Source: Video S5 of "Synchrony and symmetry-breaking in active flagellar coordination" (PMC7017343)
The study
The author films algae bearing 2, 4, 8 or 16 flagella, either swimming freely or held on a micropipette, at high speed and sub-micrometre resolution, to compare how the flagella of one cell move and are coordinated, following individual flagella where possible.

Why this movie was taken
It is one of the free-swimming recordings used to follow each flagellum separately. It shows a cell of the marine alga Pyramimonas tychotreta, which has four flagella. Single panel, greyscale light microscopy; the paper mentions no fluorescent marker or treatment for this recording. Swimming is three-dimensional and the cell rotates about its axis, so flagella may go in and out of focus. In the paper, flagellar tips were marked by hand, and tip-to-cell-centre distance served as a proxy for beat phase. The printed clock runs from 0 to 510 ms; about half of the file's 511 frames are distinct. A white scale bar is shown; its length is not given in the material available.

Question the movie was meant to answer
How does each of the four flagella move while the cell swims freely, and how are their movements timed relative to one another?

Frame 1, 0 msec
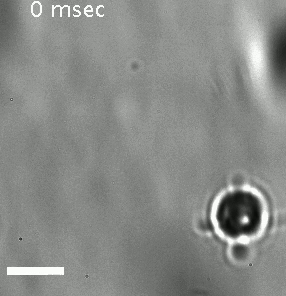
Pyramimonas tychotreta is a single-celled green alga that swims with four flagella. In this genus they arise from a pit at the anterior end, where fibres link their basal bodies. In each flagellum, dynein motors slide microtubule doublets against one another, and structural constraints turn the sliding into travelling bends. Work on other quadriflagellates shows that these four-way beats follow ordered gaits, such as trots and gallops, and that coupling through the basal fibres, more than the surrounding fluid, sets the timing. Because this cell swims freely, nothing holds its body against the forces and torques of the beat, so the recording can test how each flagellum is timed relative to its neighbours.

At 0 ms the cell is probably seen nearly along its long axis: the body is round and dark in transmitted light, and small rounded projections sit at roughly quarter-turn intervals around it. Three are clear and a fourth is only hinted at. These are probably the flagella, curved close to the body, with the faint one lying out of focus. No long, outstretched flagellum is visible, which could mean a recovery phase, a pause, or shafts directed along the line of sight. One frame cannot separate these, so beat phase and gait remain open.

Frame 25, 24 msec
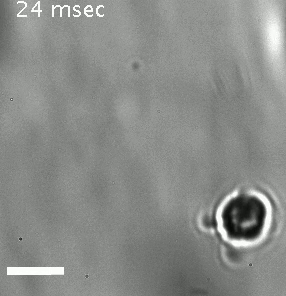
The cell is beating actively, but with only one opposite pair of flagella, so the pause considered earlier applies to part of the set at most. The flagellum beside the body uncurls at 2 ms, reaches out as a straight shaft at 4 ms, is curled again by 10 ms, extends a second time at 12 to 18 ms and is curled from about 20 ms. Its opposite partner is out at 7 to 9 ms and again at 17 to 23 ms. Each therefore beats about every 10 ms, near 100 per second, with the partner roughly 4 ms behind. That is close to, but not exactly, alternation.

The other opposite pair keeps its rounded profiles through both cycles and never reaches out. These two flagella are probably held in backward-curving bends, seen nearly end-on, although a stroke along the line of sight is not fully excluded.

The body rocks once per beat, and its outline and internal bright spot change with it, as uneven flagellar forces on an untethered cell would produce, with focus contributing. The cell hardly travels in the plane of view.

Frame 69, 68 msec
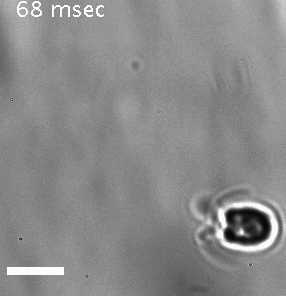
The cell turns from a nearly end-on view toward a side view over these 44 ms, with little travel. Its round profile becomes oval, and an anterior notch opens, matching the pit from which Pyramimonas flagella arise. Rigid-body tilt explains this better than a change of cell shape.

Only one flagellum keeps beating through most of the turn. Its thin shaft lies out past or along the flank at 28 to 32, faintly at 40 to 42, and again at 50 to 52 and 60 to 62 ms, and a tight curl stands at the notch between the later sweeps, at 47, 57 and 67 ms. These are successive end-of-sweep and recovery stages about 10 ms apart. The flagellum opposite, which was beating before, now stays as a rounded loop beside the notch, stirring again only in the last milliseconds. The other two lengthen into fixed arcs from the anterior end along both flanks as the side view opens.

Three flagella are therefore held curved while one strokes, and the unbalanced torque of that single flagellum probably turns the cell without moving it far. Switching a partner off without stopping its neighbour implies that the cell can control its flagella individually.

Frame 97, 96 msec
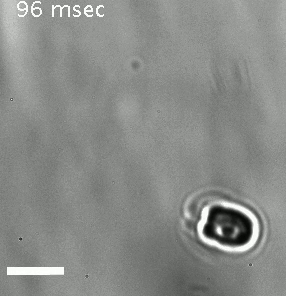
The cell starts to swim, flagella leading, as a second flagellum resumes beating opposite the active one. The loop that had been held beside the notch stretches outward at about 69 ms, then opens more widely at 79, 90 and 100 ms in rhythm with its partner's sweeps along the other side. With two opposed strokes the sideways forces partly cancel, so the cell stops turning on the spot and advances about a third of a body length in 28 ms. Stepwise advances strengthen with each beat, near 72, 82 and 92 ms.

At this scale viscosity removes inertia, so body motion follows net flagellar force almost instantly. The body slips back while the loops stand folded ahead of the notch, at about 77 and 87 ms, which is recovery, and gains ground as they open and sweep back. The beat repeats about every 10 to 11 ms.

The fainter arcs along both flanks keep their shape throughout, so the other pair is probably still held curved and adds little thrust.

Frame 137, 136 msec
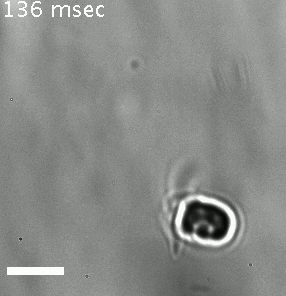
The cell keeps pulling itself forward, gaining about another third of a body length in 40 ms through four push-and-slip cycles. Forward speed peaks near 103, 114, 125 and 135 ms, and the body slips back briefly between peaks, so the beat repeats about every 10.5 ms, near 95 per second.

Two flagella on opposite sides of the anterior end do this work almost in step. Both fold into loops ahead of the notch at 98, 109, 119 and 130 ms, then reach outward and sweep back at 103, 114, 125 and 135 ms, with one lagging by at most a few milliseconds. Such a breaststroke of an opposed pair, probably timed through basal coupling, is also the running gait described in the related eight-flagellate Pyramimonas octopus [PMC7616082].

The arcs held along the flanks are still present early on and fade from focus by the end, without joining the stroke.

The internal bright features shift toward one flank, and a gap in that flank's outline becomes clear, probably because the cell is slowly rolling about its long axis.

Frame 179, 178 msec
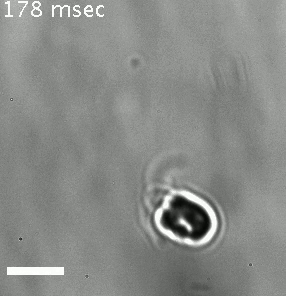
The cell goes on beating one opposed pair about every 10 to 11 ms while it swims forward another third of a body length, but the two flagella drift out of step. The side that reaches outward first sweeps past the same angle at 136, 147, 156, 166 and 175 ms, about every 10 ms. The opposite flagellum does so at 137, 148, 159 and 170 ms, about every 11 ms. The delay between them grows from about 1 ms to 4 ms, and by 174 ms one shaft is fully extended while the other lies low against the body.

Two flagella with slightly different beat rates that are only weakly coupled would separate in this gradual way. It is a drift rather than an abrupt change of gait.

As the strokes separate, the body's push-and-slip motion becomes weaker, because the two thrusts no longer coincide. It also rocks each cycle, as unequal side forces would cause, with a net turn by 178 ms. The internal bright arc becomes a short bar, consistent with continued roll, and from about 164 ms a dark ring stands at the notch, probably a held flagellum turned toward the line of sight.

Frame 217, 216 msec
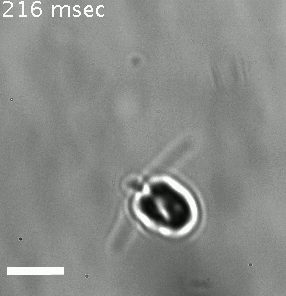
The cell completes a phase slip between its two beating flagella and brings them back into step as it swims forward another third of a body length. The faster side sweeps past the same angle at 185, 195, 205 and 216 ms, and the slower side at 183, 194, 206 and 217 ms, so the strokes meet again about 1 ms apart. Counting from 136 ms, the faster flagellum has made eight beats while its opposite made seven. The view turns only slowly and both shafts can be followed throughout, so roll bringing in a different pair is unlikely.

In Chlamydomonas, similar slips are explained by noise disturbing two weakly coupled oscillators with different intrinsic frequencies, and synchrony then returns [PMC3973360]. The same account probably fits here, with basal coupling restoring the timing.

As the strokes realign, both shafts stand out together at 204 and 216 ms, both fold close at 210 ms, and each forward step grows again.

A dark ring stays at the notch through every phase and never extends, probably the other pair held curled along the line of sight. The internal bar lengthens and turns more than the body outline, consistent with continuing roll.

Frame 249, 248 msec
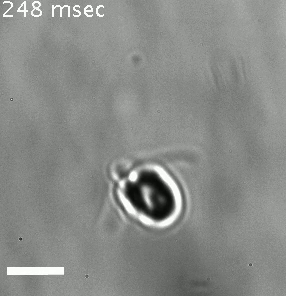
The cell holds its two flank flagella in near-synchrony for about three cycles: both are extended near 216, 226, 237 and 247 ms, and both are curled back at about 221, 232 and 242 ms. The repeat is 10 to 11 ms, about 94 per second, and one side sweeps only 1 to 3 ms ahead of the other. This renewed pairing suggests a preferred timing relationship, probably maintained through basal fibres.

The body slips back in each curled phase and advances by each extended one, netting a little under a third of a body length. With both strokes aligned, these steps are as strong as any so far. Curling therefore marks recovery drag, and extension the power stroke. One flagellum bends further toward the posterior by 248 ms, as sampling catches it later in its stroke.

The profile at the notch opens into a clearer ring but stays compact in every phase and never reaches out as the flank flagella do. That is what a flagellum held curled along the line of sight would look like. The second pair therefore probably contributes little to this stroke.

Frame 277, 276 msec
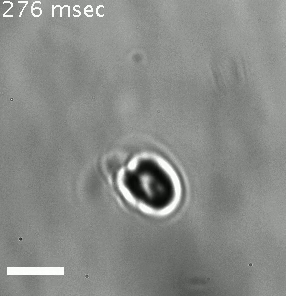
The cell keeps both flank flagella beating and shows much of the power stroke of one of them. At about 264 to 266 ms this flagellum arches out from the anterior end with its tip hooked back, while the body slips slightly. By 268 to 271 ms it is a nearly straight shaft swinging toward the posterior, and the body moves clearly forward; by 274 to 276 ms it is curved close over the flank and the body slips again. An outstretched flagellum pushed backward drags more water than one drawn in close, so each stroke nets forward travel. The outward hook is therefore late recovery, with thrust coming afterward.

The opposite flagellum, now blurred, begins to run ahead again. Both reach out at about 257 ms, but around 267 ms the opposite one leads by 2 to 3 ms, and at 276 ms it is already held out while the first lies curled. The rhythm stays near 11 ms.

Net advance drops to about a sixth of a body length. The ring at the notch persists unextended, consistent with a second pair held curled.

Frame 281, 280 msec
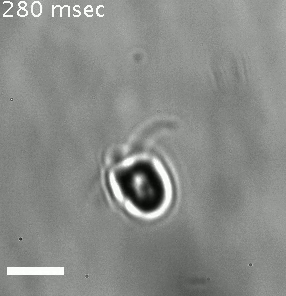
The cell is uncurling one flank flagellum, probably late in recovery, while the flagellum on the opposite side sweeps backward. The first lies as a low arch over the flank at 276 ms, lifts into a wider, hooked arch by 278 ms, and by 280 ms is a long, gently curved shaft with its tip free. Such a progressive opening fits a dynein-driven bend travelling toward the tip.

Opposite it, the blurred shaft held away from the body at 276 ms draws in toward the posterior and fades by 280 ms. It is probably finishing a power stroke, so its beat now precedes the other by close to half a cycle.

The body shifts sideways and turns about 10° toward the uncurling flagellum, the turn expected from a backward push on the other side. The notch also closes from view, suggesting some roll or tilt.

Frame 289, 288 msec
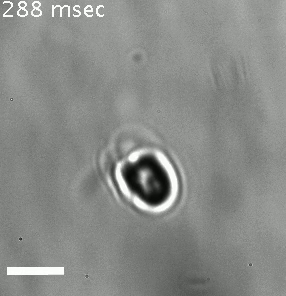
The cell completes a power stroke with one flank flagellum and starts its recovery while the opposite side strokes. The curved shaft straightens by 281 ms, sweeps backward through 283 ms and lies against the flank by 285 ms; by 287 to 288 ms a rounded arch rises near the anterior end, probably a new bend starting near the base and drawing the flagellum forward close to the body. The sweep thus takes roughly 5 ms, and the arch resembles that at 276 to 278 ms, supporting an 11 ms cycle.

A blurred shaft reappears on the opposite side by 287 ms, about 11 ms after its earlier showing. If it is the opposite flank flagellum, these two are now clearly out of step, so their earlier near-synchrony was not permanent; a member of the second pair remains possible.

The anterior end swings away from the sweeping flagellum until about 284 ms, then back as the opposite shaft emerges, as alternating torques would produce. The loop at the notch persists.

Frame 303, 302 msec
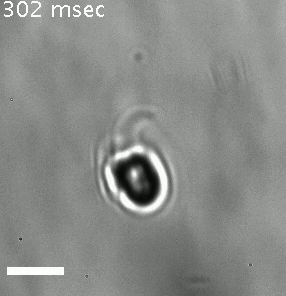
The cell repeats almost a full beat with one flank flagellum and uses it to steer and advance. The rounded arch at 288 ms lifts into a hooked arch by 290 ms, opens into a long, gently curved shaft by 293 ms, sweeps backward by 295 ms and lies low over the flank by 297 ms. The arch returns at 300 ms and the hook at 302 ms. The repeat is therefore about 12 ms, near 83 per second, slightly longer than my 11 ms estimate, and the visible backward sweep takes only about a third of it.

The body advances slightly during the sweep, its anterior end swinging away from the stroking flagellum, then turns and slips back as recovery begins, leaving mostly a sideways shift.

The blurred opposite shaft fades by 293 ms and returns at 297 ms, just as this flagellum finishes its sweep. It is probably still the opposite flank flagellum, because its sweeps have moved ahead step by step, from 2 to 3 ms near 270 ms to about 6 ms now. The alternation seen here is therefore more likely a stage in another slow phase drift than a fixed antiphase gait, although the blurred view leaves its identity less certain.

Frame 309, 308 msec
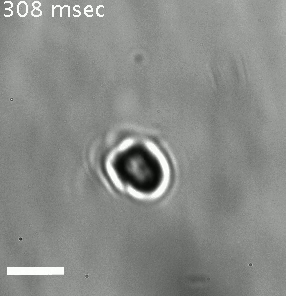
The cell drives one flank flagellum through a complete power stroke, and the opposite side starts its own as this one ends. The hooked arch at 302 ms opens into a long curved shaft by 303 ms, nearly straightens as it swings toward the posterior through 306 ms, then lies low over the body by 307 to 308 ms. A rounded bend already stands near its base at 308 ms, probably the next recovery bend forming as the sweep finishes.

The body advances by roughly a sixth of its length and turns about 15°, its anterior end swinging away from the stroking flagellum, as off-centre drag-based thrust predicts. Its outline also looks rounder and the internal bar dims, probably from tilt or roll.

The loop on the opposite side widens and a faint shaft emerges beyond it by 307 to 308 ms, about 11 ms after its last return. Alternation therefore holds for another cycle, and the period is closer to 11 ms than my 12 ms estimate. Which flagellum this shaft belongs to remains unresolved.

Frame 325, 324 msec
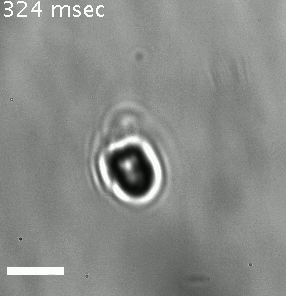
The cell completes another beat with its tracked flank flagellum, at a steady pace. The bend low over the body at 308 ms rises into an arch by 311 ms, a wide hook by 313 ms and a long, free-tipped shaft by 316 ms, then is low again by 319 ms; arch and hook return at 321 and 324 ms. The stages repeat after about 11 ms, near 90 beats per second. The small bright spot inside the hook recurs with it and is probably the out-of-focus flagellum's own inner edge, since the shaft shows a darker core between two bright edges when it straightens.

The opposite loop bulges outward at 316 ms and spreads into faint shafts by 319 ms, as this sweep ends, so the two sides still move out of step.

The body slips back during recovery and recovers that ground with each sweep, netting roughly a tenth of a body length between matching phases. It also rocks each beat. Its rounder outline and dim internal bar return at 316 ms, so what I suggested at 308 ms was roll is at least partly beat-driven wobble.

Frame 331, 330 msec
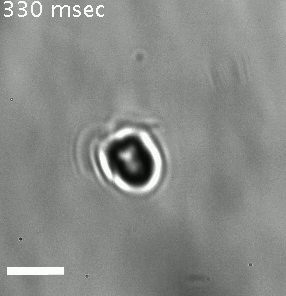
The cell makes another power stroke on its tracked side with a single flagellum. The hook at 324 ms opens into a long curved shaft by 325 to 326 ms, swings toward the posterior through 328 ms and lies low over the body by 330 ms, already arching near its base, probably the start of a recovery bend. The shaft looks like two parallel lines, but this is the outline of one flagellum slightly out of focus: the lines flank a common darker core and move as one, as they did in the sweeps at 293, 305 and 316 ms. There is no good evidence here for a neighbour beating in step.

On the other flank, an arc held close at 324 ms bulges into a wide loop by 327 to 330 ms, about 11 ms after its last bulge. It widens as the tracked flagellum sweeps but does not straighten into a shaft, so it may be a curled flagellum bent by the rocking of the cell rather than one making its own stroke.

The body slips back slightly until 326 ms, then advances about a sixth of its length during the sweep.

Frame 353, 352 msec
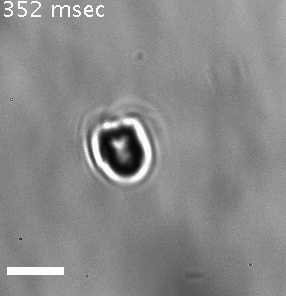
The cell runs through two more beats at an unchanged pace, pulling itself forward by roughly a fifth of its length. The tracked flagellum lies curved across the anterior shoulder at 330 ms and again at 341 ms. The loop in front of the anterior margin, with a bright spot inside, recurs at 337 and 348 ms, so the period remains near 11 ms. The bright spot is probably part of this folded flagellum seen end-on. The body slips back slightly by 337 ms and 348 ms, and advances by 341 ms and 352 ms, as expected if the loop is recovery and the following sweep gives thrust.

The opposite flank's timing is less clear. Its wide loop at 330 ms has become a closer arc at 341 and 352 ms, and no straight shaft emerges there, while another arc now curves over the tracked side's shoulder and keeps its place. These arcs may be the flagella that stay curled, coming into view as the cell rolls, while the beating pair turns toward the line of sight. Slow roll or tilt is plausible: the anterior margin looks flatter, the gap in the flank outline closes, and the internal bar becomes forked.

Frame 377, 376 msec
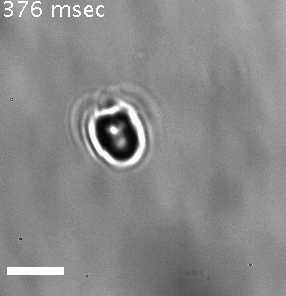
The cell keeps a steady beat and converts it into stepwise swimming. It stays nearly in place from 352 to 360 ms, advances by 364 ms, holds or slips slightly through 372 ms, then advances again by 376 ms, netting about a quarter of a body length. Each advance follows a loop or hook standing ahead of the notch, at 360 and 372 ms, which supports reading the hook as late recovery just before the power stroke. Its extension recurs every 10 to 11 ms.

This beating flagellum is visible between two wide arcs over opposite shoulders, so at least three flagella can now be seen together. The arcs do not stroke: one keeps nearly the same place through both cycles, and the other only bulges a little at 356 and 368 ms, as the body rocks before each frontal hook. They are probably flagella held curled and flexed by the moving cell, rather than rowing with a phase offset. The second beating flagellum is not separated here, perhaps because it lies behind the first along the line of sight.

The internal fork resolves into two bright spots, consistent with slow roll.

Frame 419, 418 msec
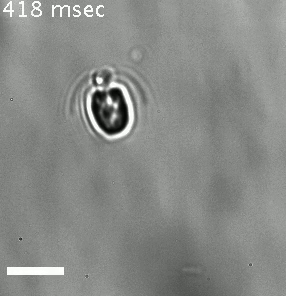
The cell pulls itself forward by a little over a third of a body length in four uneven steps, one per beat. Loops stand tall ahead of the notch at about 381, 392, 403 and 413 ms and collapse toward it by 386, 397, 408 and 418 ms. The body gains ground as each loop comes down and slips or stalls as the next one rises, so the loop is recovery and its collapse the power stroke. The beat repeats every 10.5 ms or so, about 95 per second, and the pace is unchanged.

Two arcs stay over opposite shoulders through all four beats. One barely moves, and the other flexes with each beat but never straightens or sweeps back. These are probably two flagella held curled while the frontal ones do the swimming.

At 404 to 416 ms the projection between the arcs looks double, with a second, brighter profile beside the first. It may be the other member of the beating pair, seen nearly edge-on, which would account for all four flagella; one folded flagellum remains possible. The reopened notch and the internal bright spots, now several, suggest continued roll.

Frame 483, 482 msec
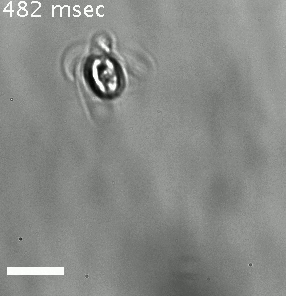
The cell keeps beating at an almost unchanged pace, six cycles of about 10.5 ms over this interval, and pulls itself forward by roughly two-thirds of a body length. A frontal flagellum stands tallest at 423, 433, 444, 455, 465 and 475 ms and folds down after each peak, as the body advances.

Beside it a second, brighter profile rises and falls at the notch, reaching out a few milliseconds after the first at 425 to 427 ms. At 461 to 466 ms a straight shaft and a neighbouring blob are separate, while arcs curve over both shoulders. All four flagella are therefore probably in view: two beating along the line of sight, and two in arcs that shift and flex but do not complete a stroke.

From 478 ms one thin shaft trails well beyond the posterior just as the frontal flagellum folds down, beside hooked arcs that stay in place. It is probably a beating flagellum ending its sweep, now visible past the body as the cell tilts.

The bright rim fades and internal spots become lateral bars as focus changes, so tilt could contribute to the apparent travel as well as thrust.

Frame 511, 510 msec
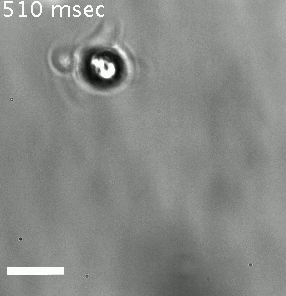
The cell keeps beating in a push-and-slip cycle, but its forward gain in the plane of view drops to about a fifth of a body length. Anteriorly, a tall shaft outlined by two lines stands ahead of the notch at about 486, 496 and 506 ms, when the body has slipped back, and is folded low at 491 and 501 ms, when the body has advanced. Forward reaching is therefore recovery, with thrust coming as it folds down. The repeat is about 10 ms. The two lines spread further apart as the cell leaves focus, so they may be the edges of one flagellum rather than two in step.

The hooked loops on both sides keep their place through these beats, so two flagella probably remain held.

The shaft trailing behind one flank is a repeated stage rather than a fixed structure. It nearly disappears at 486 to 489 ms, returns as a broad curve, is straight at 494 to 498 ms, weakens around 500 ms, and is straight again at 504 to 507 ms. It is probably the second beating flagellum sweeping back, no longer at a fixed delay from the frontal one.

The body looks rounder and its internal bars merge into a compact patch, probably from tilt toward the line of sight plus defocus, which could hide forward motion.

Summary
Pyramimonas tychotreta swims by bending its flagella, which arise at an anterior notch. Dynein-driven sliding powers such bends, and basal fibres probably help time them. At 0 ms the cell is seen nearly end-on, and one opposite pair beats while the other two flagella stay curled. From about 23 to 66 ms only one flagellum keeps beating, and the cell turns side-on with little travel. When the opposite flagellum resumes at about 67 to 70 ms, the cell starts to swim flagella-first, covering about three and a half body lengths in the plane of view by 510 ms.

A recovering flagellum rises as an arch, becomes a hook, opens into a long shaft, then sweeps backward. The stages recur every 10 to 12 ms throughout, about 90 to 100 per second. The body advances during sweeps and slips back during recovery, as expected where viscosity dominates.

The two beating flagella are nearly in step at about 104 to 136 ms, drift apart through 148 to 195 ms, are back in step by 205 ms, and drift apart again after about 260 ms. The body also rolls, so from about 350 ms the beating flagella are seen nearly edge-on ahead of the notch and two curled arcs stand over the shoulders.

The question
The movie answers this largely. The tracked flagellum's recovery arch, hook, shaft and sweep are clear at 276 to 330 ms. One opposed pair does most or all of the visible stroking, while the other two flagella keep curved shapes: arcs and loops until about 125 ms, a ring at the notch from about 164 to 290 ms, and shoulder arcs after about 350 ms. Linking these views as the same two flagella is an inference across roll and defocus. Within the beating pair, timing is not fixed. Between 136 and 217 ms one flagellum makes eight beats while the other makes seven, and their delay grows and then closes to about 1 ms. What looks like alternation at 276 to 308 ms is probably a stage of a second such drift. After 330 ms the delay within the pair is hard to measure, because the two lie along the line of sight.

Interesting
First, the cell appears to switch flagella on and off individually: swimming begins when a second flagellum joins the one already beating, while two stay curled. Confidence is high for the onset and moderate for the continued holding of the second pair. Imaging at several focal depths, with each flagellum followed from base to tip, would test it.

Second, the beating pair slips in phase. In Chlamydomonas, slips are explained by noise acting on weakly coupled flagella with different intrinsic frequencies [PMC3973360]; here the sweep rates are about 100 and 88 per second during the first slip. The slip is clear, but its cause is a guess. Measuring each flagellum's rate after removing its partner would test it.

Third, the swimming path bends to one side, by roughly 70° between the early and late parts of the movie, most of it after 180 ms. Unequal thrust between the two beating flagella, or part of a helical path, could cause this. The bend is clear; its cause is a guess. Longer three-dimensional tracks compared with stroke amplitude on each side would separate these.

